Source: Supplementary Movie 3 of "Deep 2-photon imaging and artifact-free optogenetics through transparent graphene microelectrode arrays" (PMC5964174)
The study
The authors make see-through 4-by-4 graphene electrode arrays, lay them on the exposed primary somatosensory cortex of anaesthetised mice, and test whether electrical recording can be combined with optical imaging and light stimulation.

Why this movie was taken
It is the electrical part of an experiment that also imaged blood oxygenation through the array in one mouse (strain not stated). Six electrical pulses (300 µs each, 3 Hz) were given to the whisker pad on the opposite side. The grey picture is a still image of the exposed cortex and array; the array's gold connecting wires can be visible in such images. The 16 overlaid squares mark the electrodes (each 100 µm wide, 300 µm apart edge to edge); their colour shows the local field potential, averaged over 10 trials. The frames show white, reddish and bluish shades; no colour key is given. Recordings are at 1 kHz. The clock is in ms; for each pulse only 10 ms before to 40 ms after is shown, so it jumps between pulses.

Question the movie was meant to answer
How does the electrical signal at the cortical surface vary across the array and over time around each of the six stimuli?

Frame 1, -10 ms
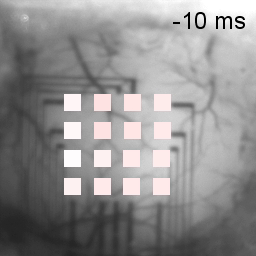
The system is the mouse's whisker-to-cortex pathway, recorded where it ends in primary somatosensory cortex. A pulse to the opposite whisker pad should excite trigeminal afferents directly. In other rodent work, their spikes relay through the brainstem and cross to the thalamus, whose axons excite layer 4 and neighbouring layers within roughly 5-10 ms. Synaptic currents flowing together along aligned pyramidal-cell dendrites then set up a field potential at the surface, shaped further by fast inhibition. Six pulses at 3 Hz will test where that response appears, how it spreads, and whether it weakens with repetition, as synaptic depression often makes it do. Pial vessels cross the exposed cortex beneath and around the array, supplying the tissue whose oxygenation was imaged in the same experiment.

Ten milliseconds before the first pulse, the cortex is at its pre-stimulus baseline. All sites sit at pale shades of one sign, nearly neutral along one edge column and slightly stronger at two adjacent sites beside the large branching vessel. This smooth, shallow gradient probably reflects residual ongoing activity, since ten trials do not fully average out slow anaesthetised rhythms, or a small recording offset. It cannot be an evoked response, and without a key its polarity is unknown.

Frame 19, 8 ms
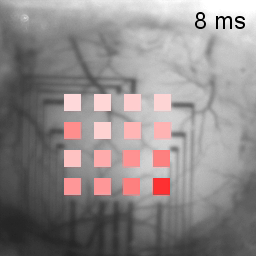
The whisker-evoked response has probably reached cortex. By 8 ms every site has swung to the baseline's sign, most strongly at the corner farthest from the large vessel, and fades roughly smoothly across the array. That corner already led at 5 ms, so the thalamic input is probably densest beneath it or just beyond the array's edge. The weaker signal elsewhere could be synaptic spread or passive volume conduction. The timing fits first thalamocortical excitation, with current entering middle-layer dendrites and returning near the surface.

The opposite-sign deflection over most sites at 2 ms is probably too early for a signal crossing brainstem and thalamus, so stimulus artefact is likelier; its recovery may contaminate the 5 ms map. One site in the formerly near-neutral edge column never matches its neighbours, suggesting an electrode difference rather than a second cortical focus.

The baseline gradient faded before the pulse, favouring residual ongoing activity over a fixed offset.

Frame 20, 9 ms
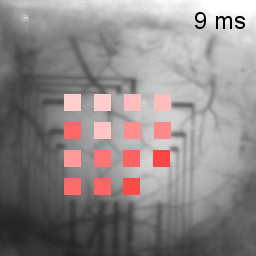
The cortex's first response is still growing steeply. Within 1 ms every visible site deepens with the same sign, and the gradient away from the leading corner is kept. The two rows nearest that corner mostly grow by 45-65%, if shade is linear, but most of the farthest row and one interior site near the vessel grow by only about 15-35%. Near and far sites therefore do not yet scale together, as one source sensed passively through tissue should; input may be synchronising faster near the corner, or leftover artefact may blunt the weak sites. No front can be seen crossing the array at this moment. Thalamocortical volleys are probably still arriving, and layer 4 cells may now be recruiting their neighbours and layer 2/3 cells, adding synaptic current.

The leading corner's marker has vanished, but the response there has probably not collapsed. That site was already near the deepest shade and its neighbours are still rising, so it has most likely exceeded the display range; its peak cannot be read.

The mismatched edge site rises with the rest, so it does record the response, still probably with a different gain or coupling.

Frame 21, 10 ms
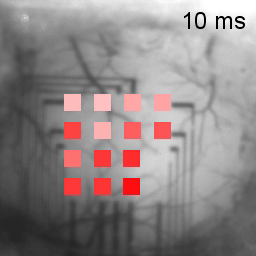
The first cortical response is still building at 10 ms, probably because thalamic input and the local excitatory cells it recruits are still adding middle-layer synaptic current. Every visible site strengthens again, mostly by about 30-45% if shade tracks voltage linearly. Near and far sites now scale together more closely than a moment ago, favouring a shared source or near-synchronous input over a front travelling across the array.

The site beside the leading corner, second strongest or nearly so a moment ago, has now vanished too, while the corner's other edge neighbour approaches the deepest shade. Loss in order of strength supports the over-range explanation and keeps the strongest field at this end; its peak and exact centre are hidden.

The mismatched edge site grows proportionally less than most, hinting at different coupling or leftover artefact. One interior site near the large vessel stays weaker than three of its neighbours; the vessel may locally alter current flow, though electrode gain could also explain it.

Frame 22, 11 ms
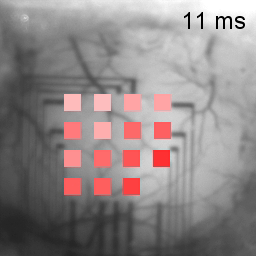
The fast first response has just peaked across most of the array and begun to fall, probably because the thalamic volley is waning and excitation is starting to reach superficial dendrites, whose inward current cancels the first surface wave. Feedforward inhibition is a less likely cause: in rats, blocking inhibition left the first surface wave of a whisker response unchanged (PMC5312787). The two rows nearest the leading corner mostly lose about a fifth to a quarter of their signal in 1 ms, if shade is linear.

The hidden site beside the corner returns as the strongest visible one, which firmly supports over-range loss; the corner itself stays hidden, so it is probably still beyond the scale.

The decay is uneven, however. The next row mostly slips by less than a tenth, the weak interior site near the vessel holds steady, and the farthest row does not fall. One source sensed passively would fade everywhere in proportion, so the earlier shared-source reading now looks incomplete: later synaptic spread or a second, differently timed source probably contributes. The mismatched edge site falls fastest, so its coupling remains suspect.

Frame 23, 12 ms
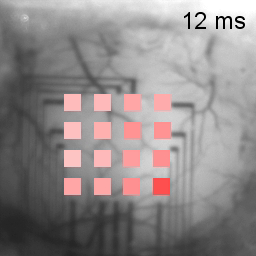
The fast cortical response is now collapsing, probably because the thalamic volley has ended and excitation reaching superficial dendrites is drawing current away from the surface. The two rows nearest the leading corner lose roughly 40-55% in 1 ms at visible sites, if shade is linear, about twice the previous step. The next row, which had barely slipped, now mostly falls by a quarter to a half, so decay began later farther from the corner.

The corner itself reappears as the strongest site, confirming that over-range voltage hid it and that the main focus lies there or just beyond the array.

The farthest row hardly changes, as does the weak interior site beside the vessel. A fast focal source probably rides on a slower, broad component, either wider synaptic activity or a shared reference signal. Low gain alone cannot explain that interior site, which should then fall with its neighbours; poor capture of fast signals, or a local difference in current, remains possible.

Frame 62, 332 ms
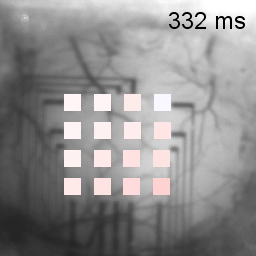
The cortical field has reversed sign, then settled to a weak baseline just before the second pulse, due at about 333 ms. The reversal starts at about 13 ms in the rows nearest the leading corner, but the first clear site is an interior one roughly 0.9 mm from that corner; the corner crosses among the last of these rows, about half a millisecond later. The near rows peak at 15-16 ms, at up to 60% of the scale, while the far corner across the array still keeps the first sign at 18 ms. In other rodent work, excitation moving from middle layers into superficial dendrites produces such a reversal, and blocking inhibition enlarges and prolongs its later part (PMC5312787), so inhibition probably limits it rather than creates it. Without a key the polarity stays inferred.

The delayed far corner suggests later synaptic spread, and a shared reference signal alone could not explain it. The reversed field weakens markedly by 25 ms, then lingers patchily to 38 ms with a slight regrowth at 32 ms, perhaps from recurrent activity.

At 332 ms nearly all sites show the first sign faintly, strongest at the leading corner. This may be a slow after-effect or ongoing rhythm, and must be discounted when judging the second response.

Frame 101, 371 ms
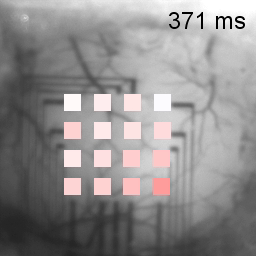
The cortex answers the second pulse with a first phase of the same sign and focus, but much weaker, and its later phase has changed. Six milliseconds after the pulse the leading corner is already ahead, though artefact may contribute that early. The response peaks near 10 ms and stays almost flat until 12 ms. The corner stays within range, and the near rows reach only about half of their first-pulse maximum, if shade is linear. Synapses still depressed 333 ms after the first volley would do this, though weak or failed responses among the ten averaged trials could look the same.

At 18 ms the two rows nearest the corner, which reversed strongly after the first pulse, only sink toward neutral, while the far corner holds its signal. The field then rebounds broadly at 25 ms and decays, remaining above its pre-pulse level at 38 ms mainly near the leading corner. The dip comes 2-3 ms later than the first reversal but keeps its layout, so a smaller reversal probably rides on a slow, same-sign field centred on the corner. Weaker superficial excitation or the shifted background could each mask it. The rebound may reflect recurrent activity; surface voltage cannot separate these.

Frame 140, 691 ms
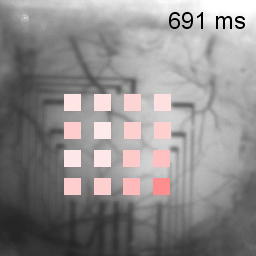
The cortex answers the third pulse, due at about 667 ms, from the same focus, but the first phase is weak, late and broad, and the early reversal seen after pulse one is absent. Eleven milliseconds after the pulse the leading corner is strongest yet well within range, whereas after pulse one it was still hidden at this latency. It peaks only at 13-14 ms, at about three quarters of the scale, and the near rows reach about half of their first-pulse maximum, so this is a weaker response and not just a shifted peak. Depression at thalamocortical or intracortical synapses probably contributes, though varying latency or failures among the ten averaged trials could also flatten it.

At 17 ms the near rows largely hold their signal, and by 24 ms the whole array fades without changing sign. The field was almost neutral 2 ms before the pulse, so a carried-over background is a less likely mask for the reversal. Weakened superficial excitation or a slower field evoked by the pulse itself fits better.

The far row and the weak interior site strengthen between 11 and 17 ms while the corner passes its peak, supporting delayed synaptic spread. The mismatched edge site's large 5 ms signal again suggests artefact.

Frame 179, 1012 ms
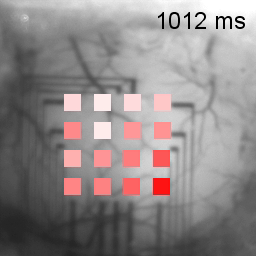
The cortex answers the fourth pulse, due at about 1000 ms, with the familiar focus and sign, and the response has partly recovered. From a nearly neutral field 1 ms before the pulse, the leading corner is ahead at 6 ms, reaches about 95% of the display range at 11 ms without vanishing, and barely falls by 12 ms. It exceeds the peaks after pulses two and three but not the first, which went over range; the near rows sit at about 60% of their first-pulse maximum. Depression is therefore incomplete and does not deepen with each pulse, so cortical state or trial-to-trial failures may matter as much.

The third response did reverse late: by 31 ms most of the far row and the weak interior site carry the opposite sign, while the leading corner keeps the first, and this persists at 37 ms. This inverts the layout after pulse one, so a uniform reference shift cannot explain it alone; delayed superficial excitation may.

The interior site and its far-row neighbour, both near the vessel, reversed most strongly yet remain weakest at 12 ms, arguing against low gain alone.

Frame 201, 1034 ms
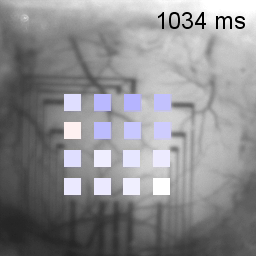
The cortex again produces a strong second phase, which begins almost together over most of the array and then outlasts at the far end. Sixteen milliseconds after the fourth pulse the field is almost neutral. Within the next millisecond the rows nearest the leading corner change sign, the corner marginally last among them, and much of the rest, including half of the far row, follows about 1 ms later. Only the two other far-row sites hold the first sign until about 21 ms. The reversal therefore does not sweep steadily outward from the input focus. The near rows peak at about 20 ms and then fade, and the corner is neutral by 34 ms, whereas three far-row sites and the weak interior site keep growing until about 30-34 ms.

This peak lag of roughly 10 ms over 1.2 mm is about 0.1 m/s, the speed of whisker-evoked waves seen by voltage imaging in mouse cortex (PMC8490437), so slow horizontal spread may carry the late part. The nearly simultaneous onset fits synchronous input or volume conduction better. The interior site shares the far row's late peak, so it probably reflects a local difference in current or poor capture of fast signals.

Superficial excitation has clearly not weakened progressively; fluctuating cortical state or background more likely masked this phase after pulses two and three.

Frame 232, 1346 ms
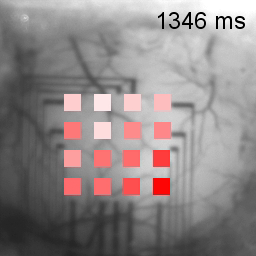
The cortex still responds strongly to the fifth pulse, due at about 1333 ms, but its first phase builds later than after pulse one. Eight milliseconds after this pulse the leading corner reaches only about a third of the scale, where it was already near the limit at that latency the first time. By 13 ms it shows the deepest shade without vanishing and every site carries the first sign. The near rows then stand at about 70% of their first-pulse maximum, already more than after pulse four, so the response is growing back even as its build-up stays late. Adapted synapses in the brainstem, thalamus or cortex probably make relay cells slower to reach threshold, though artefact recovery could distort the 8 ms map.

Carry-over is an unlikely cause: the fourth pulse's reversal had largely faded by 39 ms after it, and the field was nearly neutral before this pulse.

The opposite-sign flash 3 ms after the pulse, absent only at the leading corner and the mismatched edge site, again fits artefact. The weak interior site and its far-row neighbour lag once more.

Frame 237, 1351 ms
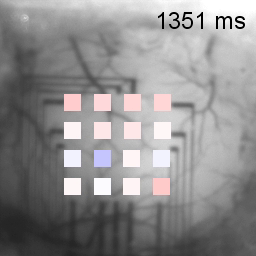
The cortex is ending its first response to the fifth pulse and starting to reverse, probably as the thalamic volley wanes and excitation shifts toward superficial dendrites. From 13 to 18 ms after the pulse, the leading corner falls to about a fifth of the scale and most of the two near rows reach neutral. The far row instead strengthens slightly until 15-17 ms and ends with more signal than most near sites, again supporting delayed synaptic spread. After the fourth pulse the field was almost neutral by 16 ms, so the fifth transition runs about 2 ms late, matching its slow build-up.

The reversal starts at the same interior site that led after pulse one, roughly 0.9 mm from the leading corner: it keeps falling at 15 ms while most others briefly recover, and changes sign by 17 ms. The corner, where the first phase is strongest, is again late. Reversal may begin beside the focus, or residual first-phase current may mask it at the corner.

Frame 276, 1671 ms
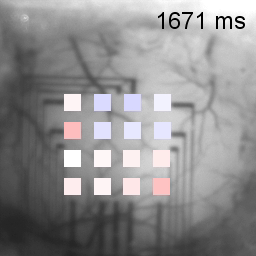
The cortex completes a full reversal after the fifth pulse, probably as excitation reaches superficial dendrites, and is just beginning its sixth response. By 24 ms every site has reversed, most strongly at the leading corner and nearby edge sites. The interior site that reversed first also peaks first, at about 21 ms against 23 ms at the corner, and fades sooner. Masking of the corner by leftover first-phase current would delay its onset, but this lasting lead suggests that local timing differs too. By 31 ms the near rows have faded, while the weak interior site and its far-row neighbour remain weaker at 24 ms and then grow, repeating the delayed spread. At 38 ms the near rows return faintly to the first sign while most of the far row stays reversed, as after pulse three.

The field is nearly neutral 3 ms before the sixth pulse, due at about 1667 ms. Four milliseconds after it, the corner carries the first sign, but the mismatched edge site matches it and most far sites show the opposite sign. Artefact probably still mixes with any earliest input.

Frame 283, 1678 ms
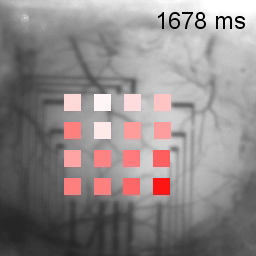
The cortex mounts its sixth first-phase response from the same focus, again more slowly than its first, probably because repeated stimulation has left synapses along the relay or in cortex partly depressed. By 11 ms after the pulse the leading corner nears the display limit without vanishing; after pulse one it was that strong by 8 ms and hidden from 9 ms. Whether the eventual peak is also smaller cannot yet be told.

The rise has two stages. From 4 to 6 ms the opposite-sign signal over the far half shrinks and the near rows strengthen modestly, then the field nearly stalls until 7 ms. Steep growth follows. The pause probably separates artefact recovery from the main synaptic volley, although weak early thalamic input could contribute to the first stage.

The weak interior site and its far-row neighbour cross neutral only around 9 ms and gain least afterwards, so their weakness is not just a leftover offset. The mismatched edge site holds steady during the pause, then grows with the others.

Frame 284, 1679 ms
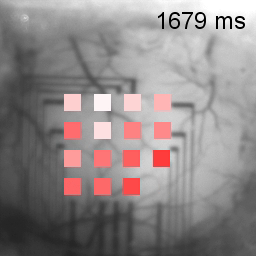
The cortex's sixth first-phase response is still climbing 12 ms after the pulse, probably because a slower or less synchronous thalamic volley is still adding middle-layer excitation faster than superficial excitation can cancel it. After pulse one the field was already collapsing at this latency. The leading corner, near the deepest shade a moment ago, has now vanished while nearly all other sites strengthen, so it has most likely gone over range, as it did after pulse one but about 3 ms later.

After pulse four that corner was only close to the limit at 12 ms, and the visible near sites now exceed their values after pulses two to five while staying about a quarter below the first. Adaptation therefore does not simply deepen with each pulse: the cortex still responds strongly, mainly with a delay.

Most sites gain roughly 10-25%, if shade is linear, with the gradient kept, favouring a shared source or near-synchronous input. The weak interior site rises slightly and its far-row neighbour hardly changes, again fitting locally different current or poor capture of fast signals.

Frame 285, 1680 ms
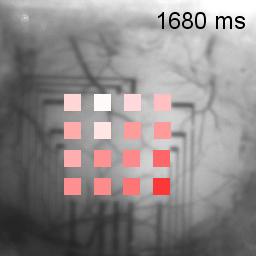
The sixth first-phase response has just peaked and begun to collapse, probably as the thalamic volley wanes and excitation reaches superficial dendrites. By 13 ms after the pulse every comparable site has weakened, mostly by 20-30% in the two rows nearest the leading corner, if shade is linear. The turn comes about 2 ms later than after pulse one.

The corner reappears near the deepest shade after one hidden sample, again supporting over-range loss. After pulse one it was hidden for three samples and its neighbour vanished too; here that neighbour stayed in range, and visible near sites peaked about a quarter lower than at first. The averaged sixth peak is therefore later and smaller than the first, yet the largest since. Partial synaptic depression fits, although timing jitter or weak responses among the ten trials could also flatten the average.

The far row already slips by 10-20%, unlike at the first peak. The mismatched edge site again falls fastest, by about 40%, keeping its coupling suspect.

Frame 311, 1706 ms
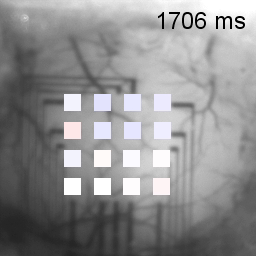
The cortex completes a sixth full reversal, the strongest of the train, probably as excitation moves into superficial dendrites, then returns almost to baseline. The change of sign begins at about 16 ms after the pulse in the near rows on the side away from the leading corner, slightly before the corner itself. By 17 ms all near rows have reversed, whereas after pulse five they were only near neutral at this latency, so the delay does not simply lengthen with each pulse.

The reversal peaks at about 20-21 ms, centred on the corner at over 80% of the scale, against 45-55% there after pulses one, four and five. A first phase smaller than the first pulse's thus precedes a larger second phase. Stronger recurrent excitation or weaker inhibition would do this, since in rats blocking inhibition enlarges this later wave (PMC5312787); better-aligned trials could also raise the average. Most of the far row holds its maximum only around 26-35 ms as the near rows fade, again favouring slow synaptic spread. From 13 to 17 ms the weak interior site's far-row neighbour strengthened slightly, while the interior site rose only briefly.

By 39 ms the corner is faintly first-sign, and the mismatched edge site more so.

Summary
Whisker-pad pulses excite trigeminal afferents, whose spikes (from other rodent work) cross through brainstem and thalamus to reach somatosensory cortex. Synaptic currents along pyramidal dendrites then produce the surface field. In rats the first surface wave reflects excitation alone, whereas inhibition limits the later one (PMC5312787). Before the first pulse the cortex shows only a shallow gradient (-10 ms). By 8 ms every site carries one sign, led by the corner farthest from the large vessel. Most sites peak near 10 ms, and by 12 ms the field is collapsing. The near rows reverse at about 13 ms and peak at 15-16 ms, while the far corner still keeps the first sign at 18 ms.

Each later pulse, about 333 ms apart, evokes a first phase with the same sign and focus, generally building later. In the near rows it drops to about half after pulses two and three, then recovers to roughly 60-75% of the first by pulses four to six, if shade is linear. The sixth peaks at about 1679 ms, roughly 12 ms after its pulse. Full reversals follow pulses one, four, five and six, the sixth being strongest, but are masked or absent after pulse two and late and partial after pulse three. By 1706 ms the field is near baseline. Synaptic depression and changing cortical state probably both contribute.

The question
The movie answers this partly. In space, the first phase is strongest at one corner and declines across 1.2 mm, with a local weak spot near the vessel (11, 1012 and 1678 ms). In time, it grows between about 6 and 13 ms. It then usually reverses across the near rows within 1-2 ms, beginning away from the corner, while the far row follows 1-8 ms later and peaks late (12-18, 1016-1034, 1683-1706 ms). The focus is stable across all six pulses, but size, timing and the second phase vary. Polarity and voltage lack a key, over-range sites vanish (9-11 and 1679 ms), stimulus artefact clouds roughly the first 5 ms (1671 ms), and the true focus may lie outside the array. One averaged mouse gives no measure of variability.

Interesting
1. The first phase halves and then partly recovers, while its peak stays later; the sixth peaks about 2 ms after the first's latency and its reversal is the largest. Depression that only deepens cannot explain this. Failures or jitter among averaged trials could: in the paper's single-trial movie, three of six single pulses evoked little or no response. I am confident of the pattern, less so of the cause. Single-trial thalamic and layer 4 recordings, at several pulse rates, would separate these.

2. The far row's reversed field peaks roughly 10 ms or more after that of the near rows (1034, 1706 ms), although half of that row begins to reverse only 1-3 ms behind them. The late part fits horizontal spread at about 0.1 m/s, as voltage imaging has shown in mouse cortex (PMC8490437); the early onset fits synchronous input or volume conduction. I am fairly confident of the lag, less so of the cause. Laminar probes at both ends, voltage imaging and local synaptic blockade would test it.

3. The interior site and its far-row neighbour, both near the vessel, respond weakly and late at first yet reverse clearly (1012, 1706 ms). The vessel may alter current flow, local circuits may differ, or the electrodes may capture fast signals poorly. My confidence in a biological cause is low. Measuring impedance across frequencies, shifting the array and mapping barrels afterwards would distinguish these.

